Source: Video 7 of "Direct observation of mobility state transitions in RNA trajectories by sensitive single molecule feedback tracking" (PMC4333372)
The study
The authors built a light sheet microscope that finds a particle's 3D position in real time and moves the stage to keep it in focus. They use it to follow single RNA particles in nuclei of living, explanted salivary gland cells of the midge Chironomus tentans.

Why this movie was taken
It is the example of ribosomal RNA tracking. Nuclei were microinjected with an oligonucleotide against 28S rRNA carrying red dyes (red signal) and with NTF2-Alexa546 (green), which fills the nucleoplasm, marks the nuclear envelope as a rim and is excluded from nucleoli and chromosomes. Green is a reference stack overlaid by stage position. Top: raw data with trajectory lines and a bar showing z position (µm). Bottom: 3D rendering of nuclear envelope (green), nucleolus (cyan, reconstructed from the dark area in the green channel) and the particle trajectory; axes in µm. Frames are 16.5 ms apart; the printed number appears to be time in ms (unit not labelled), spanning about 3.7 s. The green square is not explained.

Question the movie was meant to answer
How does a single rRNA particle move over time, and does its motion vary with its position in the nucleus?

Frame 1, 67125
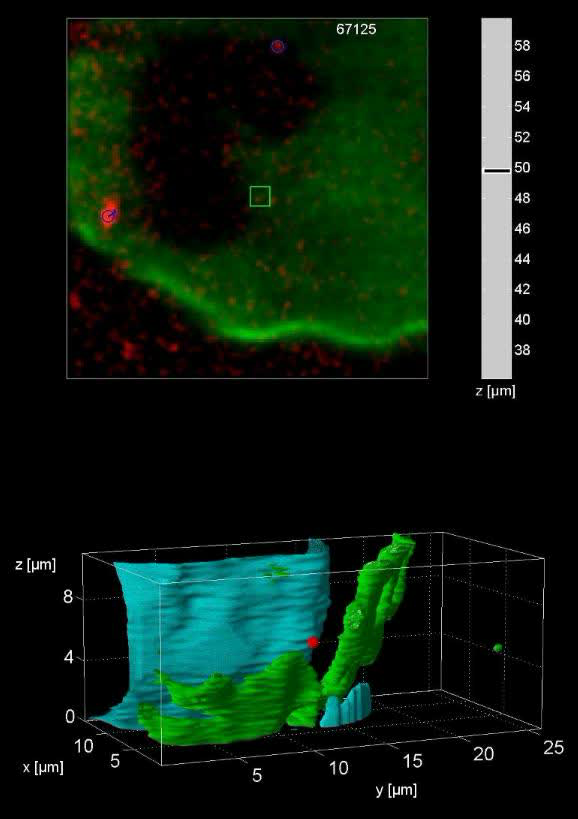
This is a salivary gland nucleus of Chironomus tentans, a giant polytene nucleus whose large nucleolus makes ribosomes. In eukaryotes generally, RNA polymerase I transcribes rRNA there. The 28S part is processed and packed with proteins into pre-60S particles, which leave the nucleolus, cross the nucleoplasm largely by diffusion and exit through nuclear pores. The oligonucleotide against 28S rRNA should therefore mark large-subunit precursors. Free probe is unlikely to form compact spots: in buffer a 30-mer diffuses at about 130 µm²/s, and these nuclei are only a few times more viscous (PMC2909143), so it would smear out. Off-target binding remains possible. NTF2 binds pore proteins, so its bright rim marks the pore-studded envelope, while its haze fills the nucleoplasm. The experiment asks whether one particle moves differently near the nucleolus, in open nucleoplasm or at the envelope.

At the start, the particle is already outside the nucleolus, in the strip of nucleoplasm between the dark, NTF2-excluding body and the envelope, about 3 µm inside the rim. The 3D view likewise places it between the two surfaces. The dark body is taken as nucleolus, though chromosomes exclude NTF2 too. The track is only a short stub, so its motion cannot yet be judged. The bright signal is elongated, perhaps from movement during exposure or a neighbouring particle. Fainter specks lie on both sides of the envelope and are probably mostly noise.

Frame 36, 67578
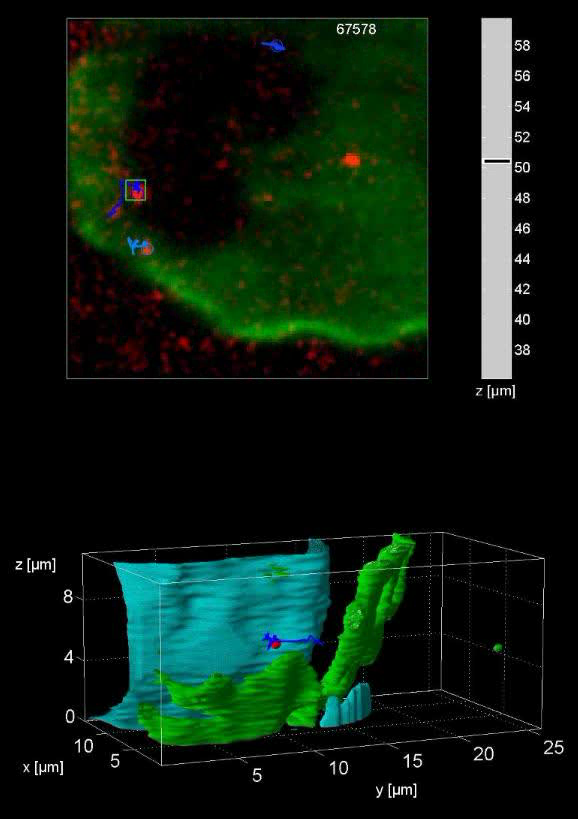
The particle moves away from the envelope and up to the nucleolus, the reverse of the export direction. This is what diffusion allows: a large-subunit precursor that has left the nucleolus has no motor driving it toward the pores, so it can wander back.

Its motion also changes along the way. In the first 0.14 s or so it crosses about 3 µm of nucleoplasm in a fairly straight run. That is three times what would be typical at the roughly 2 µm²/s of the fastest mRNA particles in these nuclei (PMC2909143), so it is a rare excursion, a faster state, or a switch between neighbouring particles. It then turns into the nucleolar edge and spends the remaining 0.3 s or so making short, overlapping steps there, with the track knotting up in both views. These steps still amount to about 1.3 µm²/s, close to the 1.7 µm²/s maximum of pre-60S particles in HeLa nuclei (PMC8551241), so the knot is ordinary wandering rather than arrest. The particle now lies where NTF2 has fallen to about a third of its level in the strip. The nucleolar edge is therefore not sharp, and clear entry cannot be told.

A second particle, tracked partway through, jitters beside the envelope without crossing it. It first appears some 5 µm from the tracked one, so it has probably drifted into focus.

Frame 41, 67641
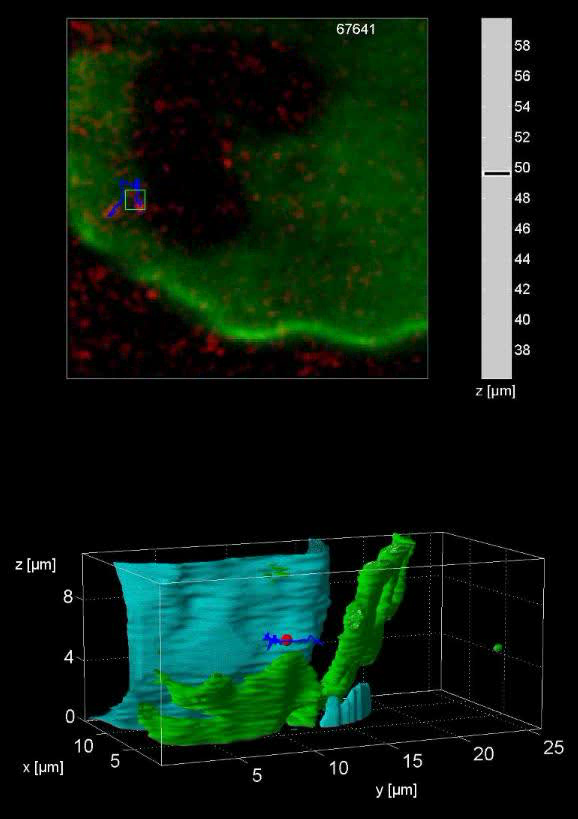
The particle has come loose from its small cluster of steps and is moving again, about a micrometre along the nucleolar border within roughly 60 ms, as the track grows a new branch out of the knot. Whatever held it there was therefore brief, which argues against stable binding and fits either weak, reversible contacts with border components or simple chance clustering. The new branch heads back partly toward the envelope but hugs the dark body's edge rather than crossing the strip. That shows neither re-entry nor directed export. The z readout falls by just under a micrometre, so some of the motion is probably axial, and the weaker, smeared signal fits fast movement during exposure or drift out of focus.

The second particle, beside the envelope, is lost after about 15 ms without visibly crossing. A bright spot in the open nucleoplasm also fades within two frames. Both have probably diffused out of the thin focal plane, though bleaching is possible, which is why only the particle followed by the stage yields a long track.

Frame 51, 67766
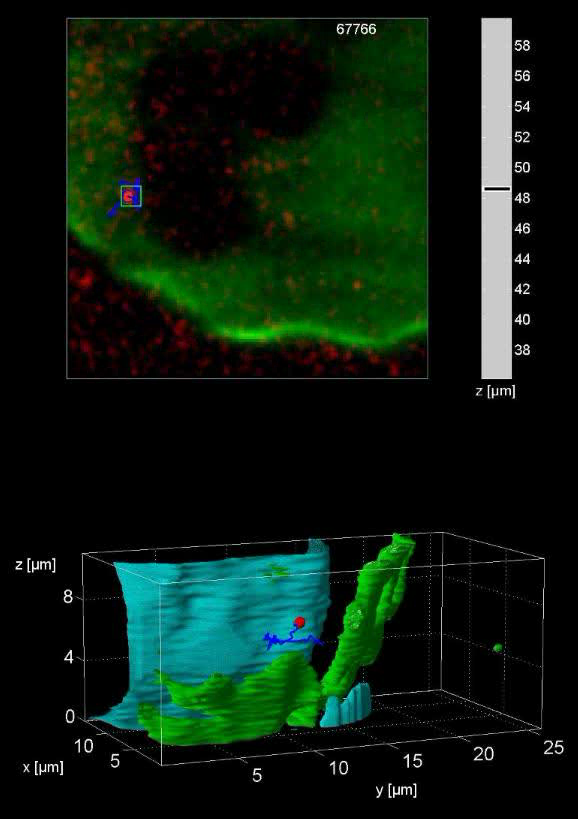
The particle is still at the nucleolar border, and much of its movement is now in depth along its face, something the flat view hides. Over about 125 ms it wanders laterally over roughly a micrometre, ending about that far from where it was. In the 3D view it climbs about a micrometre above the earlier, nearly flat track, and the z readout shifts by a similar amount (it falls, because the two axes run in opposite senses). It is therefore moving about as freely along the surface as across it, not sitting still.

The axial shift is gradual across the interval. That could reflect chance in a diffusive walk, or the dense nucleolar body limiting movement to one side. The steps fit free diffusion at about 2 µm²/s, like the fastest mRNA particles and inert dextran in these nuclei (PMC2909143), though one short stretch is a poor measurement.

The last lateral step carries the particle slightly back into the strip, over its own old path, without entry or export. Its signal is bright and compact again, so the earlier dimming was probably blur or defocus, not bleaching.

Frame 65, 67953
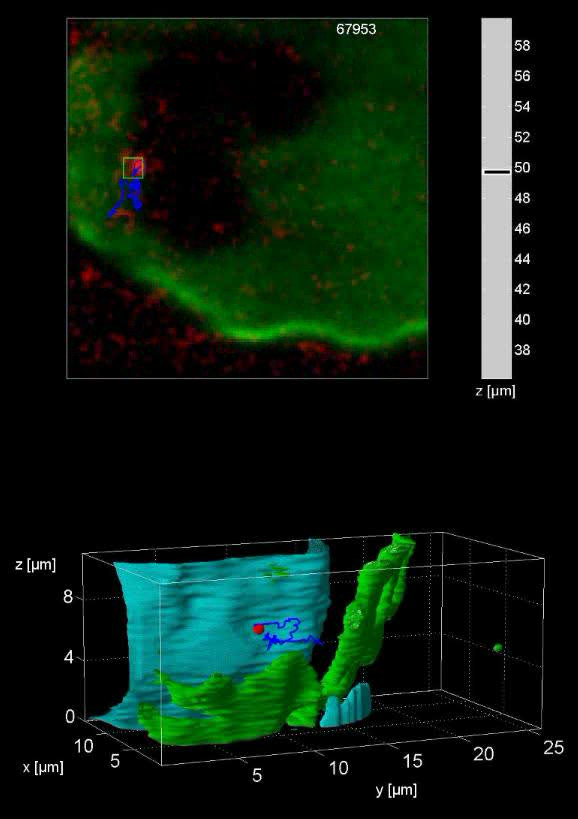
The particle now travels along the nucleolar border into nucleoplasm it had not yet visited, so it is not held at the earlier cluster of steps. For about 60 ms it jitters over its old path. It then covers nearly 2 µm in roughly 95 ms, dimming partway, and slows in the last 30 ms. It stays in the strip beside the nucleolus, neither nearing the envelope nor clearly entering the dark body. The run probably reflects ordinary diffusion, perhaps deflected by the dense body. Its length fits a coefficient of several µm²/s, though one run cannot exclude other explanations. The z readout rises by about 1.2 µm, but the 3D track drops much less, so the axial movement remains uncertain.

Inside the dark body, another bright spot stays almost in place for over 100 ms before fading. It could be a precursor held by nucleolar assembly factors or a nascent transcript. If it is rRNA, it hints at slower motion inside than outside.

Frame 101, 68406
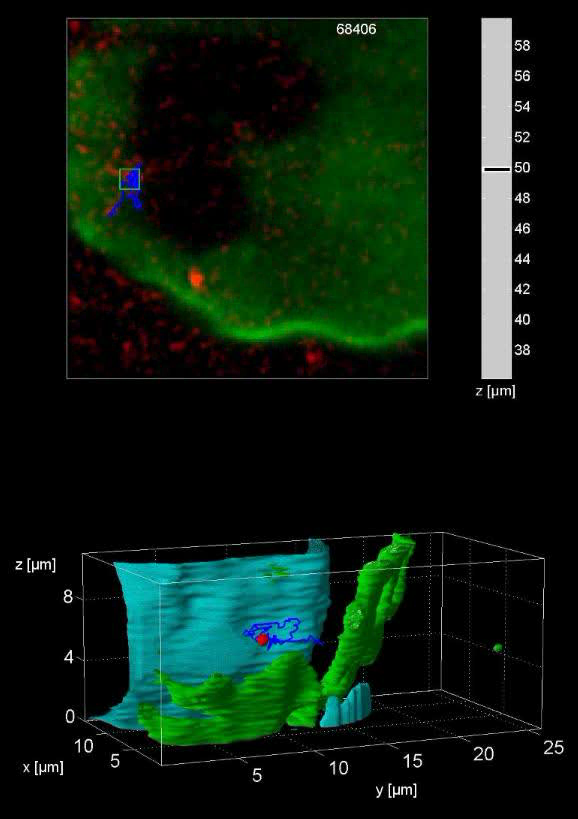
The tracked particle does not carry on along the border. It moves to the nucleolar face, where around 68000–68016 it partly sinks into the reconstructed nucleolar surface, a touch or shallow dip rather than clear entry. It then turns back, and after about 450 ms it lies over its old path beside the nucleolus, about a micrometre from where it started, as expected for a molecule diffusing without direction.

A second probe spot confuses the live tracking here. It lies on the same border about 2 µm from where the tracked particle ends, and it stays in place throughout, so it is probably another particle held at the nucleolar edge. At about 68016 the tracking window jumps onto it and then loses it from 68109 to 68172. The drawn track does not follow: it stays with the first particle, whose signal runs back along the border between 68063 and 68172. The window recovers it by 68203. Identity is thus better supported than the lapse suggests. New overlapping steps then thicken the knot, and the particle drops by about 0.7 µm in 3D, which fits weak contacts or simple wandering along the border.

Probe signal overlaps one patch of envelope from roughly 68109 to 68172, then fades, perhaps a particle pausing at pores; no crossing is visible. A bright particle appears beside the rim at the end and is about a micrometre further in by 68406, having probably diffused into focus.

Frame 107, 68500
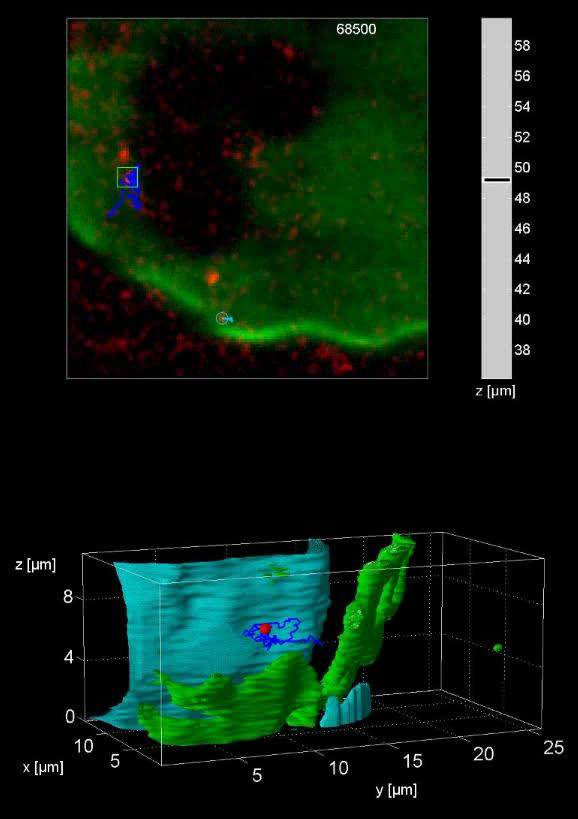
The tracked particle stays beside the nucleolus for another 94 ms, adding only short steps to its existing knot. The movement is again partly in depth: after a small dip the particle climbs, for a net rise of roughly 0.7 µm in 3D, and the net fall in z readout agrees. Repeated small moves fit loose confinement by crowding or brief contacts, though ordinary diffusion also revisits old ground. The brighter spot along the border about 2 µm away is not a newcomer but the same stationary neighbour that caught the live tracking before, so a second particle seems to be held at this nucleolar edge for longer than the tracked one.

The particle between nucleolus and envelope stays in focus, so it was not just passing through. It swings up toward the nucleolar tip, dimming, then back, ending over 1 µm along the strip, as expected for undirected diffusion at a few µm²/s. From 68453 a fainter tracked candidate jitters just inside the envelope without crossing, so proximity to pores has not yet led to visible export.

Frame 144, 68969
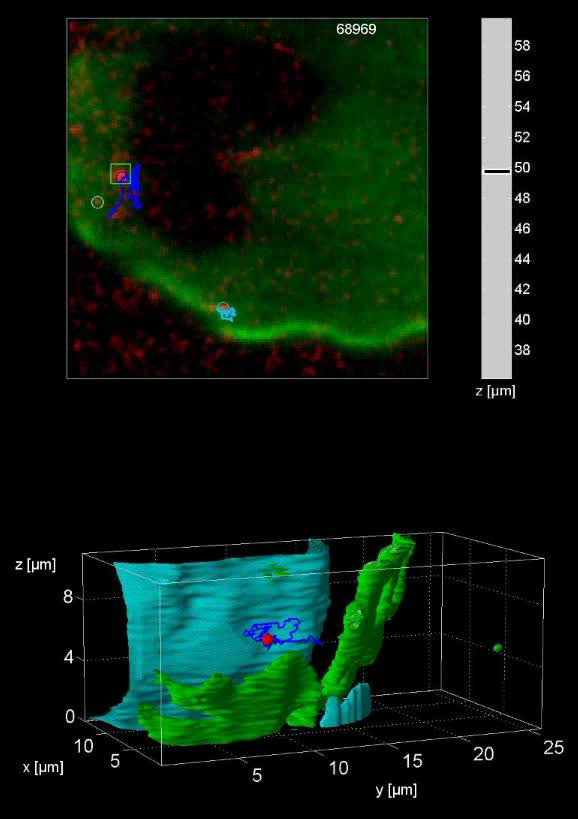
The tracked particle stops almost completely at the nucleolar border. From 68500 to about 68860 it stays within about 0.1 µm in plan and in depth, where diffusion at the roughly 2 µm²/s of the fastest mRNA particles in these nuclei (PMC2909143) would typically carry it over 1.5 µm. Even their slower 0.5 µm²/s fraction would move nearly 1 µm, so transient binding or tight trapping now looks far likelier than chance or simple crowding. The site lies in the blurred rim of the nucleolus, where NTF2 is at about half its level in the strip. The hold is reversible: by 68875 the particle is moving outward, ending about 0.7 µm away and similarly lower in 3D, as the opposing rise in z readout agrees. Its signal stays well above background during the pause, partly hidden by the drawn track. The stationary neighbour on the border remains too, about 2 µm away.

The fainter candidate just inside the envelope keeps jittering within roughly a micrometre without crossing, probably held near the pores or by peripheral structures. Another, inside the dark body, barely moves from 68594 to 68875. It occupies the same site, within about 0.2 µm, as the spot seen there around 67844, which fits a precursor retained in nucleolar material and flickering in and out of view. In HeLa, pre-60S particles are mostly immobile in nucleoli (PMC8551241). The bright particle in the strip has vanished by 68563, as a freely diffusing one leaving focus would.

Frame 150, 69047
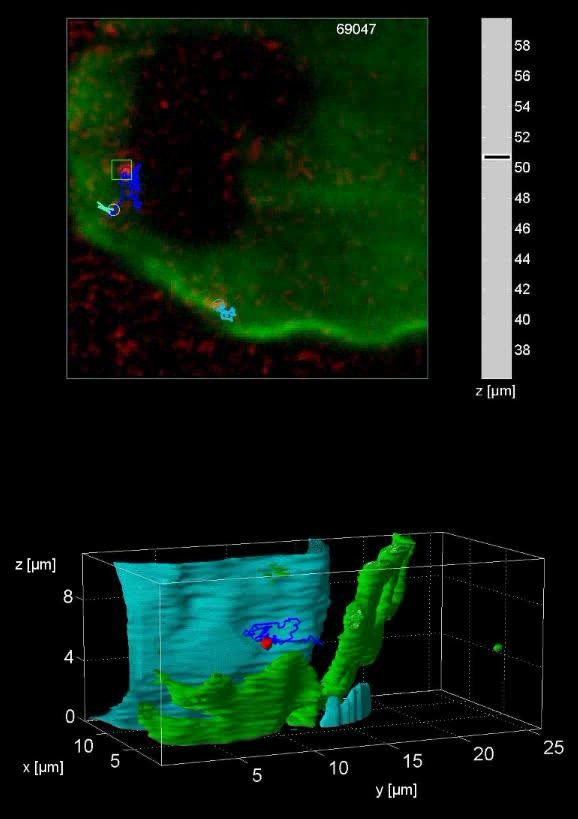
The tracked particle slows again, slightly outward from its last stopping place. Over 78 ms it shifts laterally by only a few tenths of a micrometre, where free diffusion at about 2 µm²/s would typically carry it about 0.8 µm; so short a stall may be chance. It is not yet in open nucleoplasm: NTF2 here is still only about half its level in the strip, as at the earlier stall. The particle is therefore still in the outer fringe of the nucleolus, and crowding or weak binding there could act as before. The z readout rises by about 1 µm but the particle drops only some 0.3 µm in 3D, so the axial movement is uncertain.

Nearby, a faint second candidate swings back and forth over roughly a micrometre, once within about 16 ms. That would suit noise mislinked between two spots; unbound probe that fast should smear out.

The candidate just inside the envelope brightens for several frames, making it more credible as a real particle. It still does not cross, consistent with retention near pores or peripheral structures.

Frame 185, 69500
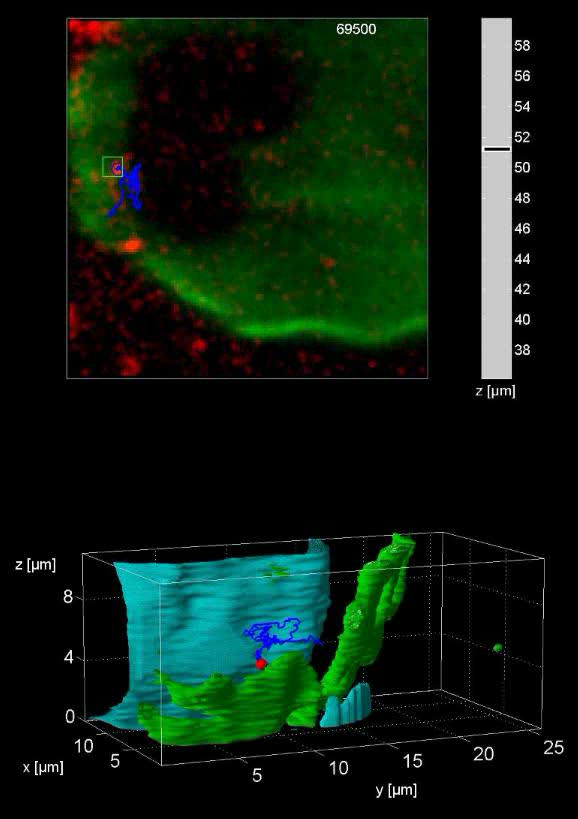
The tracked particle makes its longest stall so far, and it does so in the outer fringe of the nucleolus. NTF2 at this spot is about half its level in the strip, as at the earlier stall. Most of the drop of over 1 µm in 3D comes first, before 69125. From then to 69406 the particle stays within about 0.2 µm laterally and a few tenths of a micrometre in depth, where diffusion at about 2 µm²/s would typically carry it about 1.5 µm. It has thus slid down the nucleolar face and been caught again about a micrometre from its earlier stopping place. Brief binding to nucleolar-surface or perinucleolar structures is plausible, though none is visible. A small further drop follows, and its signal weakens by 69500.

Probe signal sits on one patch of envelope from 69266 to about 69422, then fades. It does not visibly cross, although in HeLa export through a pore takes only about 24 ms and about two thirds of attempts fail (PMC8551241), so this may be an unsuccessful or blocked docking. A brighter particle appears just inside the envelope by 69406 and touches it by 69500, about 1.7 µm away if it is the same one. It may be docking at pores or merely passing; no crossing is visible.

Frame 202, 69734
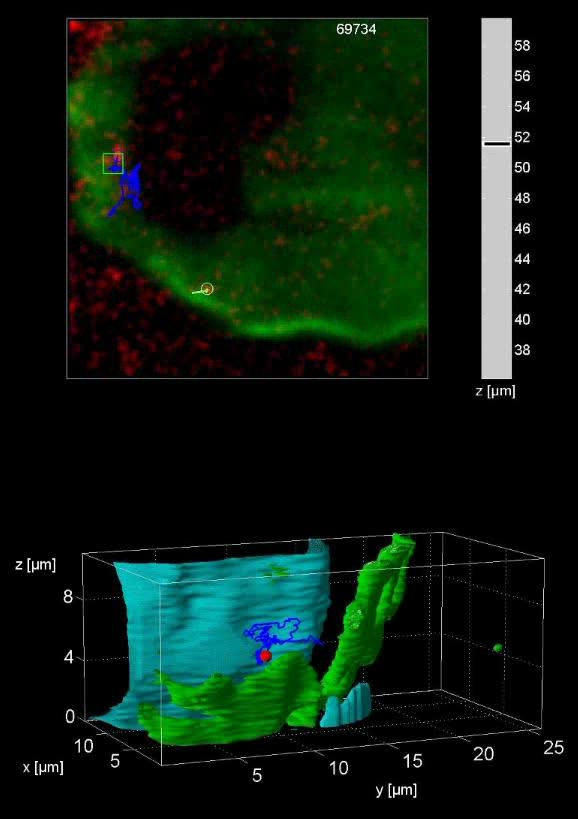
The tracked particle remains held in the outer fringe of the nucleolus, extending its longest stall to about 0.55 s. It stays within roughly half a micrometre laterally until 69672, where free diffusion at about 2 µm²/s would typically carry it about 2 µm. Repeated rebinding to structures at the nucleolar rim is plausible. The probe signal is clear in most frames, so noise alone is unlikely to explain it. By 69734 the signal sits about half a micrometre toward the upper flank of the nucleolus, which may or may not be release. The particle ends about 0.6 µm higher in 3D but the z readout also rises, so the axial movement remains uncertain.

The bright particle on the envelope stays for at least 30 ms, then dims. By 69641 a similar one lies inside the nucleus, over 2 µm along the strip. If it is the same particle, it touched the envelope and diffused back, showing that reaching the rim does not ensure export. Another faint candidate jitters just inside the envelope without crossing.

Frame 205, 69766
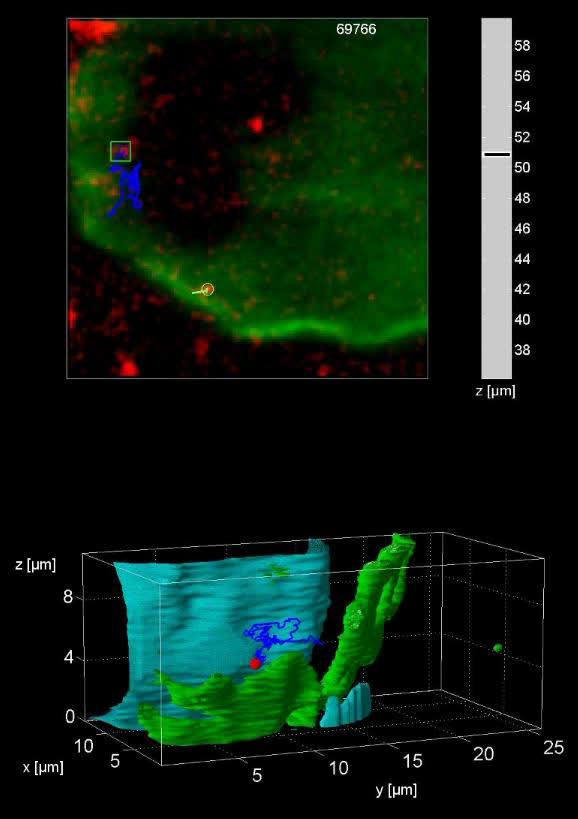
The tracked particle comes free of its roughly 0.55 s stall. Over 32 ms it moves about 1 µm along the border, back toward the nucleolus's upper flank, following the offset signal that left release uncertain before. Free diffusion at a few µm²/s could readily produce such a step, so whatever held the particle was reversible, though a switch to a neighbour cannot be excluded. The signal now lies a little deeper in the blurred nucleolar border. This is continued contact at most, not clear re-entry, and again shows no directed export. The particle drops about half a micrometre in 3D while the z readout also falls, so axial movement stays uncertain.

A bright spot flashes just inside the far edge of the dark body in the last frame. A spot had already flickered at this same site several times from about 69450, so this is probably a particle held there and moving in and out of focus, rather than a newcomer. The candidate inside the envelope stays put, consistent with retention near the nuclear periphery, without crossing.

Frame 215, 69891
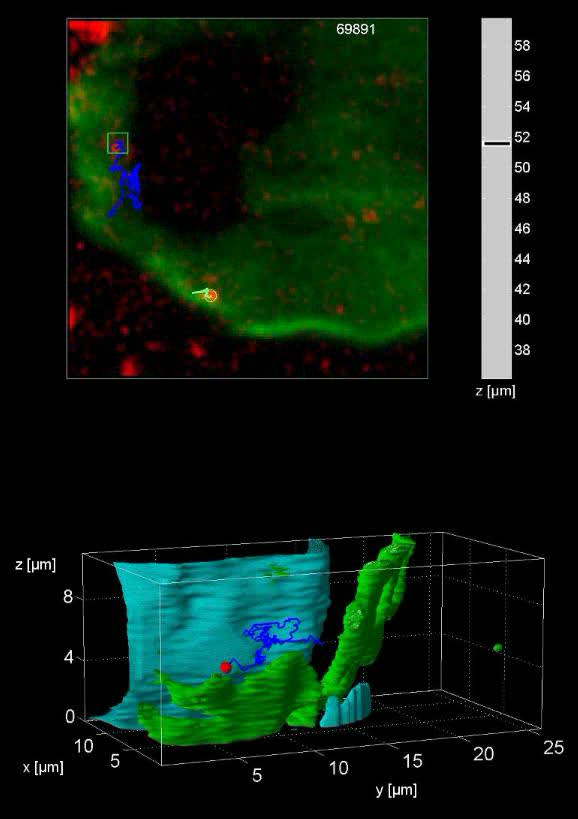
The freed particle keeps going along the nucleolar flank, then slows again. In the first 31 ms it adds about a micrometre to its track in 3D, extending along a stretch of border it had not visited. It then nearly stops, and from 69828 to 69891 it stays within roughly 0.3 µm at the edge of the dark body, where free diffusion at about 2 µm²/s would typically carry it 0.7 µm. This repeats the run-and-stall pattern and fits brief contacts or crowding, though so short a pause may be chance. The probe signal is clearer in the early frames, making the position more credible. The particle stays nearly level in 3D while the z readout rises about 0.7 µm, so the axial path is uncertain.

Near the envelope, a bright particle appears just inside the rim at 69828 and is gone by 69891, probably having diffused through focus. The neighbouring candidate brightens and shifts about half a micrometre toward the rim without crossing. The spot inside the far edge of the dark body has faded by 69797; since it had flickered at that site before, brief defocus is at least as likely as bleaching.

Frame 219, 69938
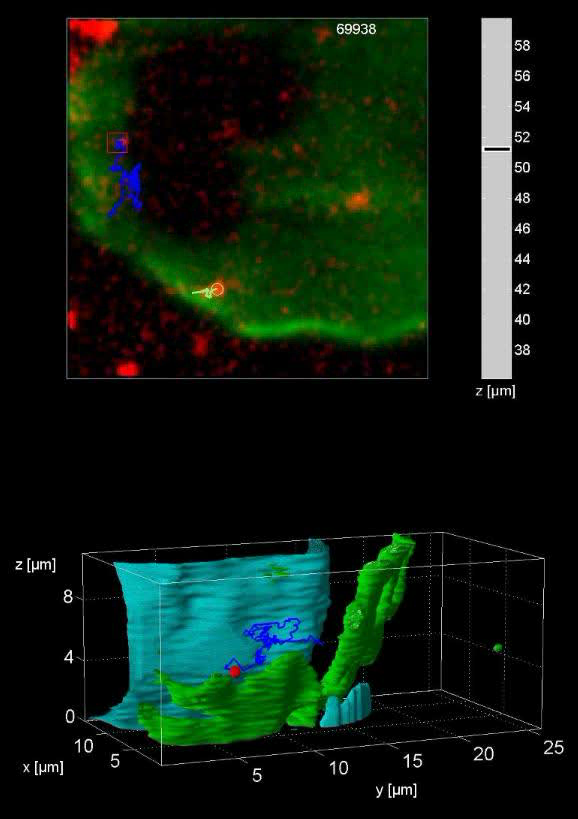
The tracked particle remains held at the nucleolar edge, extending the stall that was too short to interpret to about 110 ms. Since 69828 it has moved laterally by only a few tenths of a micrometre, where free diffusion at a few µm²/s would typically carry it over 1 µm. Chance is now less likely, and brief contacts or crowding fit better. In 3D it drifts roughly half a micrometre back over its own track and slightly lower, without clear entry into the nucleolus. Its signal is weak, and the marker turns red at 69938, as in the earlier gap, so this last position is uncertain and the stage may be losing it.

The candidate just inside the envelope moves about half a micrometre back inward while staying bright, reversing its approach to the rim. Being near pores has again not led to visible export. In open nucleoplasm, a spot brightens by 69938, probably another particle diffusing into focus.

